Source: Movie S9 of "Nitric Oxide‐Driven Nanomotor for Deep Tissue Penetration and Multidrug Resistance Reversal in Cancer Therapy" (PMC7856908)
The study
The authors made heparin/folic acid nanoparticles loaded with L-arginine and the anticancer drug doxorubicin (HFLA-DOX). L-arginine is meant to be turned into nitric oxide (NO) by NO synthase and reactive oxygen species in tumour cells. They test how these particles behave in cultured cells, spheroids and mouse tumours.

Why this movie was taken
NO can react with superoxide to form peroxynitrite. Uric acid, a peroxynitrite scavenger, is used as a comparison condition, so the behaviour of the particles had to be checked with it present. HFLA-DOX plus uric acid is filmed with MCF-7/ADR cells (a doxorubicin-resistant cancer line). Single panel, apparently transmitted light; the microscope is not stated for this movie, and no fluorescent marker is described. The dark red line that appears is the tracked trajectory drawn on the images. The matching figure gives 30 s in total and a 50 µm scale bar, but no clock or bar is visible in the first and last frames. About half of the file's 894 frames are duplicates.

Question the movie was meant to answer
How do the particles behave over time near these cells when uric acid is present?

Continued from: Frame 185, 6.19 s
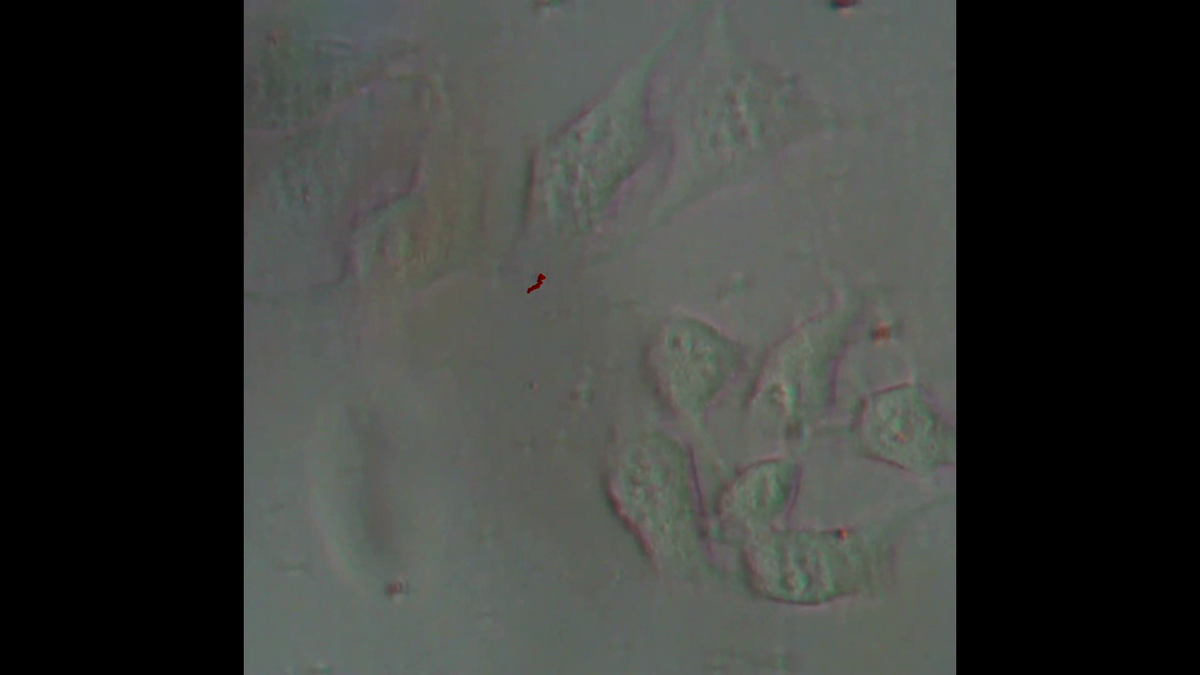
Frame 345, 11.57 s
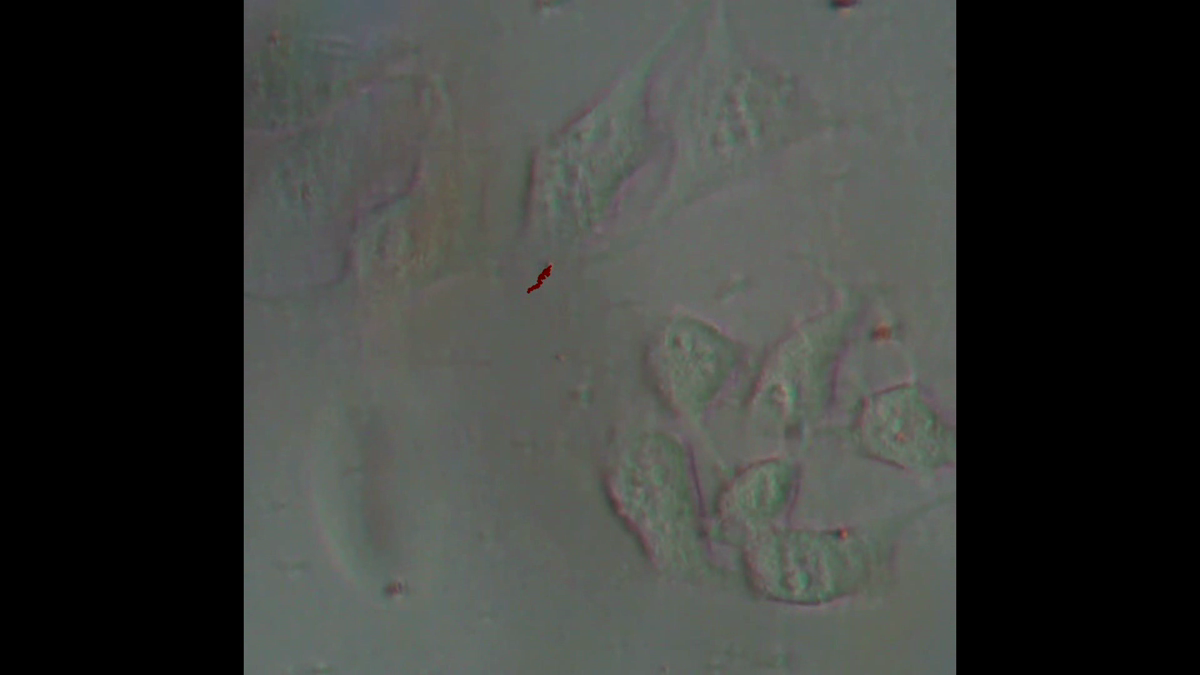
The tracked particle advances, doubles back and advances again, so its progress toward the upper cells is not steady. It gains about 2.5 µm, judged from cell size, by about 7.8 s, retreats over its own path by 1.5 to 2 µm until about 10 s, and then recovers nearly 3 µm by 11.57 s. The net gain of roughly 3 to 4 µm is about what a micrometre-sized cluster would diffuse in 5.4 s, and the reversal is what thermal jostling predicts. Over the whole 11.6 s, however, its net displacement of about 8 µm is more directional than such a cluster would usually show, so jostling alone is becoming less comfortable as an explanation.

The fainter speck, which can be followed without a break, has moved even farther, about 9 to 10 µm, along the gap and toward the upper cells. That shared heading strengthens the case for a weak flow, with the unequal distances perhaps reflecting chance, size or height above the glass. NO-driven push with uric acid present is not excluded, but would not by itself align two particles unless both responded to a common chemical gradient. The MCF-7/ADR cells and their specks stay fixed, so stage drift is not the cause.

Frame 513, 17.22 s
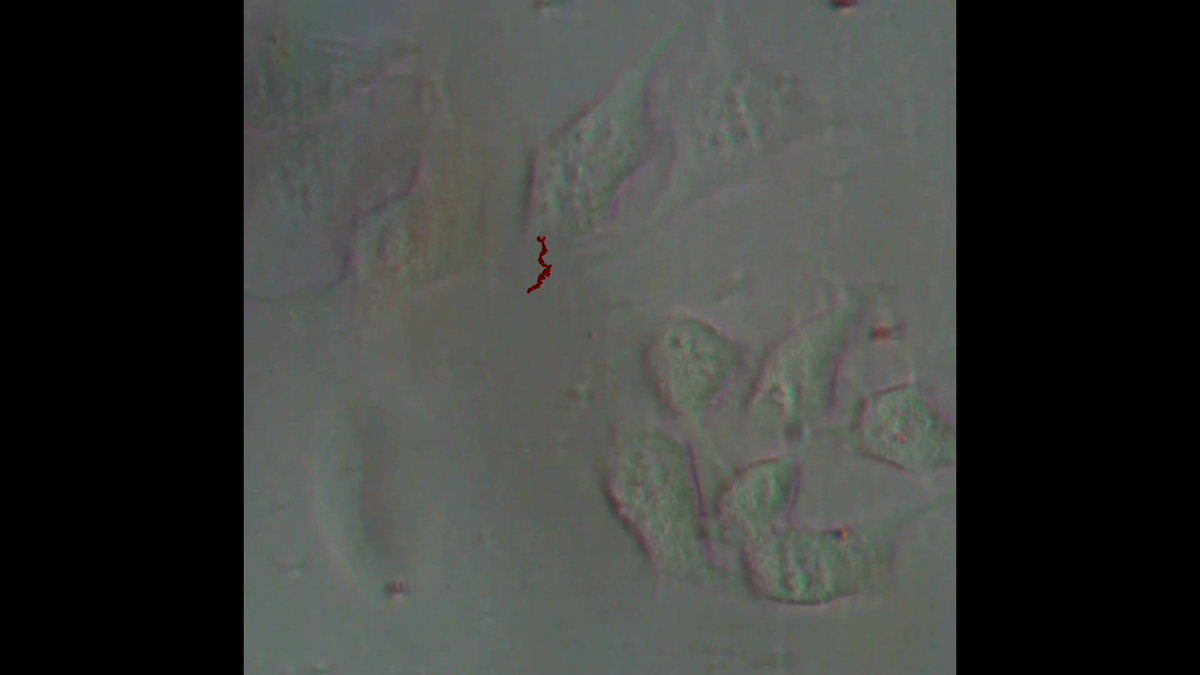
The tracked particle has wandered up to the lower margin of the nearest upper MCF-7/ADR cell, so uric acid has not prevented motion. It adds roughly 6 to 7 µm, judged from cell size, first bending away from its old diagonal and then heading more directly toward the cell. Its advance continues to about 16.3 s, then slows into a small sideways hook, as jostling or weak hindrance near the cell could produce; contact or uptake cannot be seen.

The net displacement since the start, about 13 to 14 µm, is over twice what a micrometre-sized cluster would typically diffuse, so drift or propulsion becomes more likely. The fainter speck keeps its own earlier heading, moving about 9 µm obliquely along the gap, of which nearly 5 µm is toward the upper cells. A third speck, which has come into view beyond the lower cells, moves 4 to 5 µm in that same direction. The shared component in three particles at different places around the cells favours a slow flow, with independent jostling adding the sideways differences. Attraction to cell-derived NO synthase activity or reactive oxygen species remains a guess. The cells stay fixed.

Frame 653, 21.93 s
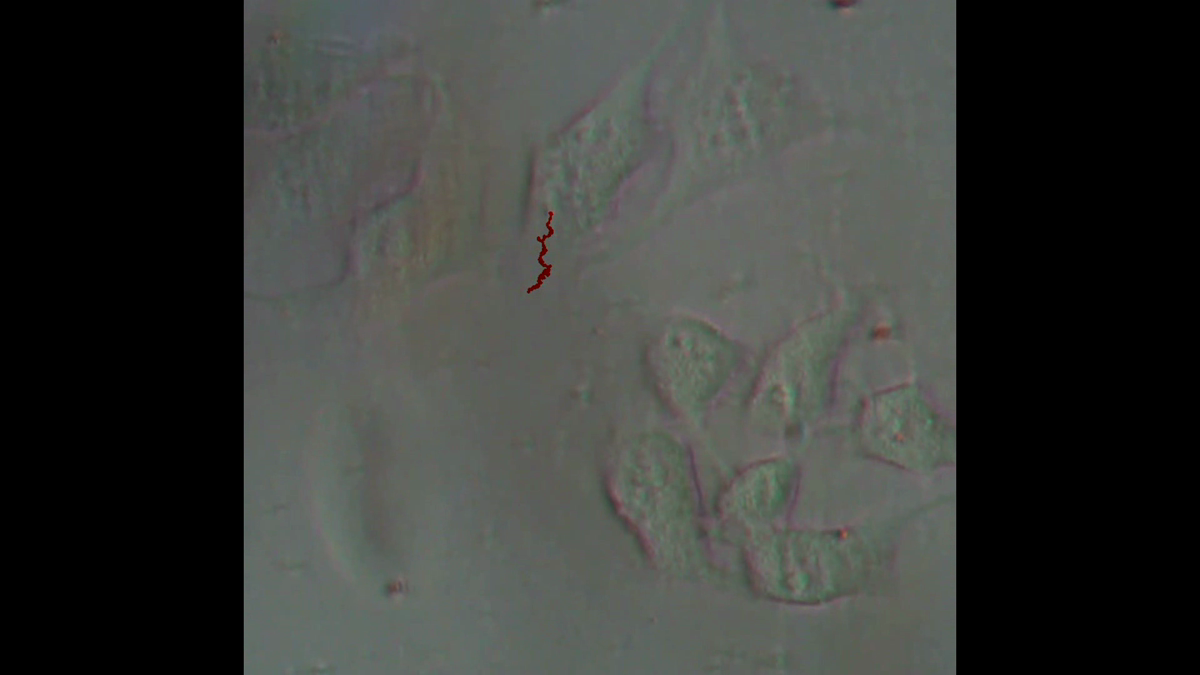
The tracked particle continues past the lower margin of the nearest upper MCF-7/ADR cell, and its track end now overlaps that cell's edge, so the sideways hook was a brief detour rather than capture. It adds roughly 6 to 7 µm, judged from cell size, first veering sideways and then heading back along the cell, with most of the late advance by about 21.2 s and little after. Overlap in projection could mean passing above the cell, touching it or being taken up.

Its net travel, now about 20 µm, is around three times what a micrometre-sized cluster would typically diffuse in 22 s. A much smaller cluster could diffuse this far, but its early stalls would then be surprising. Directed motion, whether flow or propulsion, is therefore better supported with uric acid present.

The fainter gap speck first moves on and then slips back, ending only about 2 µm away, while the third speck, beyond the lower cells, moves 7 to 8 µm in the tracked particle's direction. Jostling of a free particle could offset that much drift in the gap speck over 4.7 s, so a shared flow still fits all three, and an NO-driven push remains possible. The cells and their attached specks stay fixed.

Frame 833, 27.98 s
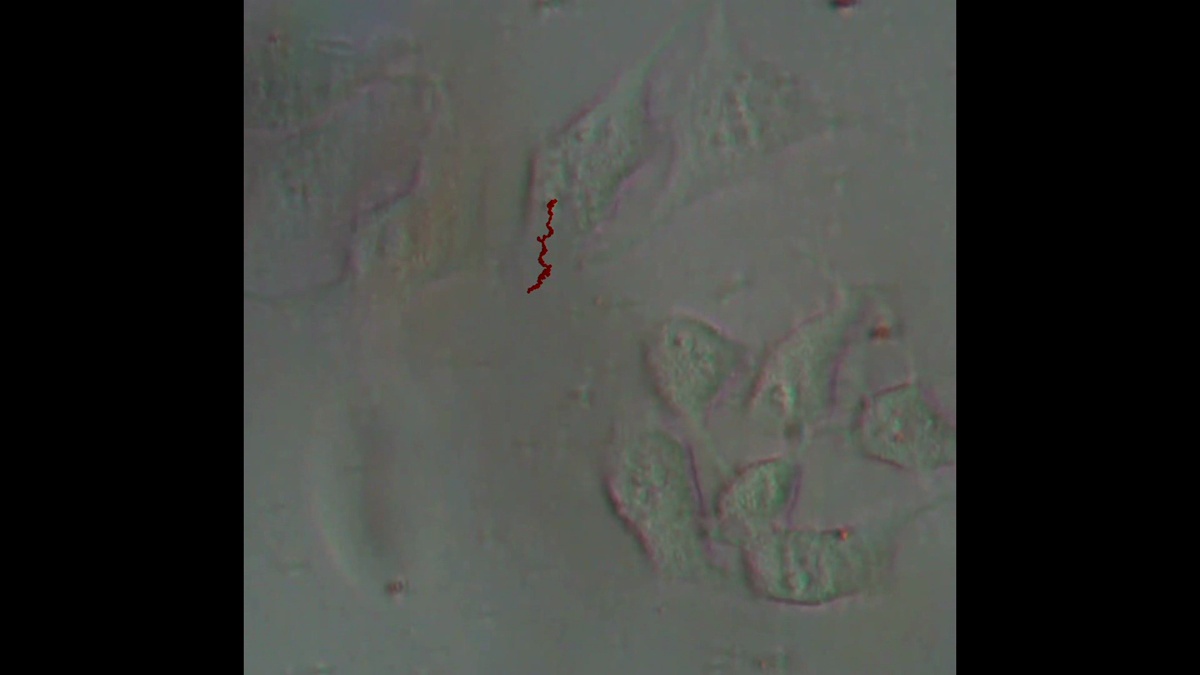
The tracked particle slows after moving over the edge of the upper MCF-7/ADR cell, in projection. Its path gains only about 3 to 4 µm, judged from cell size: it advances until about 24 s, dwells to about 26.3 s, makes a short oblique hook of 1 to 2 µm by about 26.7 s, and then dwells again. Diffusion alone could supply these steps. The dwells could be chance, drag near the membrane or brief loose binding, but binding and uptake are not visible.

Net travel is now about 23 µm, still roughly three times what a micrometre-sized cluster would typically diffuse, so directed motion with uric acid present remains better supported overall. The fainter gap speck moves about 7 µm toward the upper cells, and the speck beyond the lower cells shifts 2 to 3 µm the same way. A fourth speck enters the field beyond the lower cells at about 24 s and also moves 2 to 3 µm in that direction. One uneven drift may therefore carry all four, making NO-driven push hard to isolate. The cells and their attached specks stay fixed.

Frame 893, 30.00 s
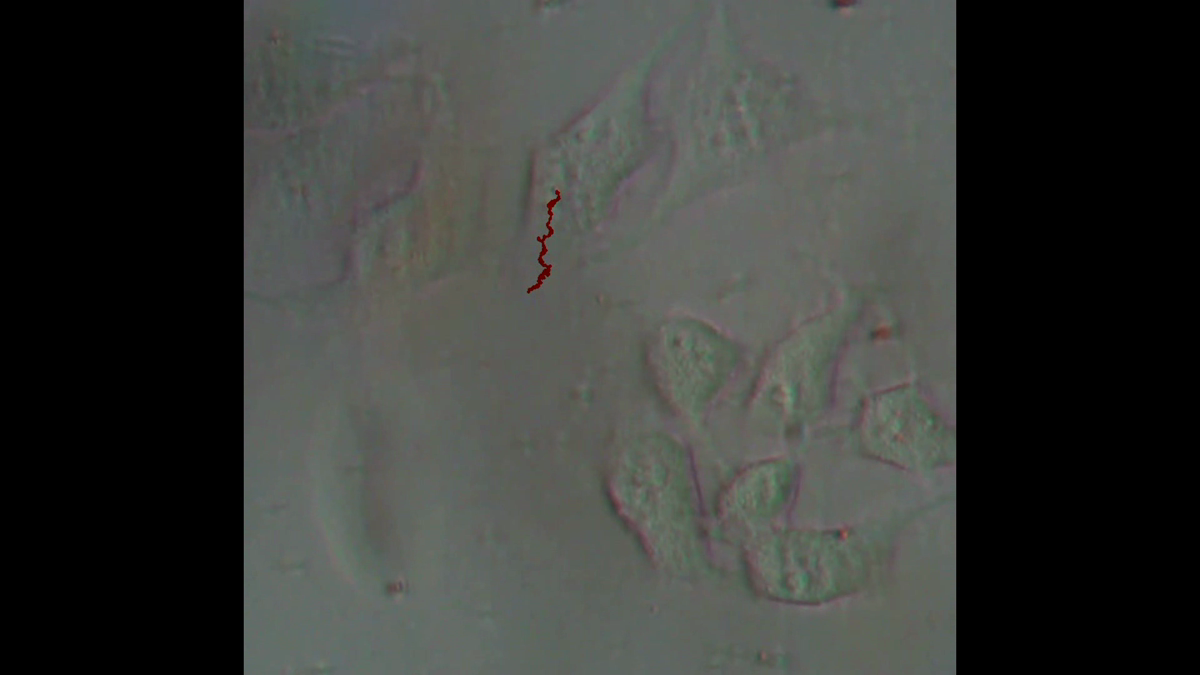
The tracked particle moves on again over the upper MCF-7/ADR cell in projection, so its dwell was a pause and firm binding or capture there is unlikely. It takes one step of about a micrometre between roughly 28.3 and 28.9 s and another between about 29.3 and 29.7 s, gaining 2 to 2.5 µm in all, judged from cell size. A free micrometre-sized cluster would diffuse about that far in 2 s.

The fainter gap speck shifts by about a micrometre or less. Beyond the lower cells, one speck shifts about a micrometre sideways and the newest one about 2 µm in the direction of the upper cells. Over 2 s jostling is as large as any slow drift, so these differences do not test a shared flow. The cells and their attached specks stay fixed.

Over 30 s, the tracked particle's net travel of about 25 µm is some four times what its own short-term jitter would give by diffusion, so something directs it. The gap speck drifts toward the upper cells at nearly the same rate, 0.9 against 0.8 µm/s, which points to a flow as much as to propulsion. Motion therefore persists with peroxynitrite scavenged, as expected if NO, rather than peroxynitrite, supplies any push, but showing that NO does so, or what uric acid changes, would need matched controls and many tracks.

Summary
MCF-7/ADR cells should supply the NO synthase and reactive oxygen species that turn particle-borne L-arginine into NO. Uneven NO release could add a push to Brownian jostling, while uric acid removes peroxynitrite. None of this chemistry is visible here. The cells stay fixed for 30 s, as flat cell-edge lines in the kymograph confirm, so particle motion is not stage drift.

The tracked particle, single or a cluster, takes small steps until about 1.5 s and nearly stalls to 3.3 s. It then wanders toward the upper cells, doubling back between about 7.8 and 10 s, and reaches the nearest one's lower margin by 17.22 s. It overlaps that cell in projection by 21.93 s, dwells from about 24 to 26.3 s, and moves on in short steps. Its net travel is about 25 µm, roughly 0.8 µm/s, scaled only from cell size. Its own jitter over about a second predicts only about 6 µm of net diffusion in 30 s, a fourfold gap that does not depend on the scale. Directed drift is therefore well supported. Several specks on the lower cells never move, so they are probably attached.

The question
The movie answers partly. With uric acid present, the tracked particle stays mobile, following a kinked, stop-and-go path with a persistent overall heading (0.00, 2.69, 17.22 and 30.00 s). Scavenging peroxynitrite therefore does not abolish motion, which is compatible with an NO-driven push. It does not show that NO drives it. Three untracked specks, two of them beyond the lower cells, move in the same overall direction at similar rates, so a slow flow explains the heading at least as well. Without uric acid (Movie 7), a particle covers a broadly similar distance relative to cell size, and no second mobile speck there tests for flow. With NO synthase inhibited (Movie 3, particles without doxorubicin), three of four tracked particles barely leave their starting dots. That is less than free Brownian motion should give, so they may be stuck rather than merely unpowered. One track per condition cannot show whether uric acid changes speed or direction.

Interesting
1. The untracked gap speck, followed without a break, ends about 34 µm from its start. It drifts toward the upper cells at about 0.9 µm/s, against 0.8 for the tracked particle. A third speck, beyond the lower cells, manages about 0.8 to 0.9 from 11 s, and a fourth, seen only from 24 s, moves the same way. Attraction to nearby cells should give different headings at different places, so shared flow is the simpler reading. Confidence is moderate, because four particles are few. Inert beads of matched size, and cell-free dishes, would test it.

2. The tracked particle passes over a cell's edge, pauses and continues. It may lie above the membrane or bind only briefly, so arrival need not mean uptake. Passage in projection is clear, but its height is unknown. Three-dimensional tracking with a membrane dye, or doxorubicin fluorescence, would separate these.

3. Specks on the lower cells hold still for 30 s, including one crossed by the kymograph line. They could be surface-bound clusters, confined vesicles or debris; vesicles carried along microtubules would often move. Immobility is clear, but identity is a guess. Particle labelling with endosome markers, and washing or quenching of surface signal, would test it.

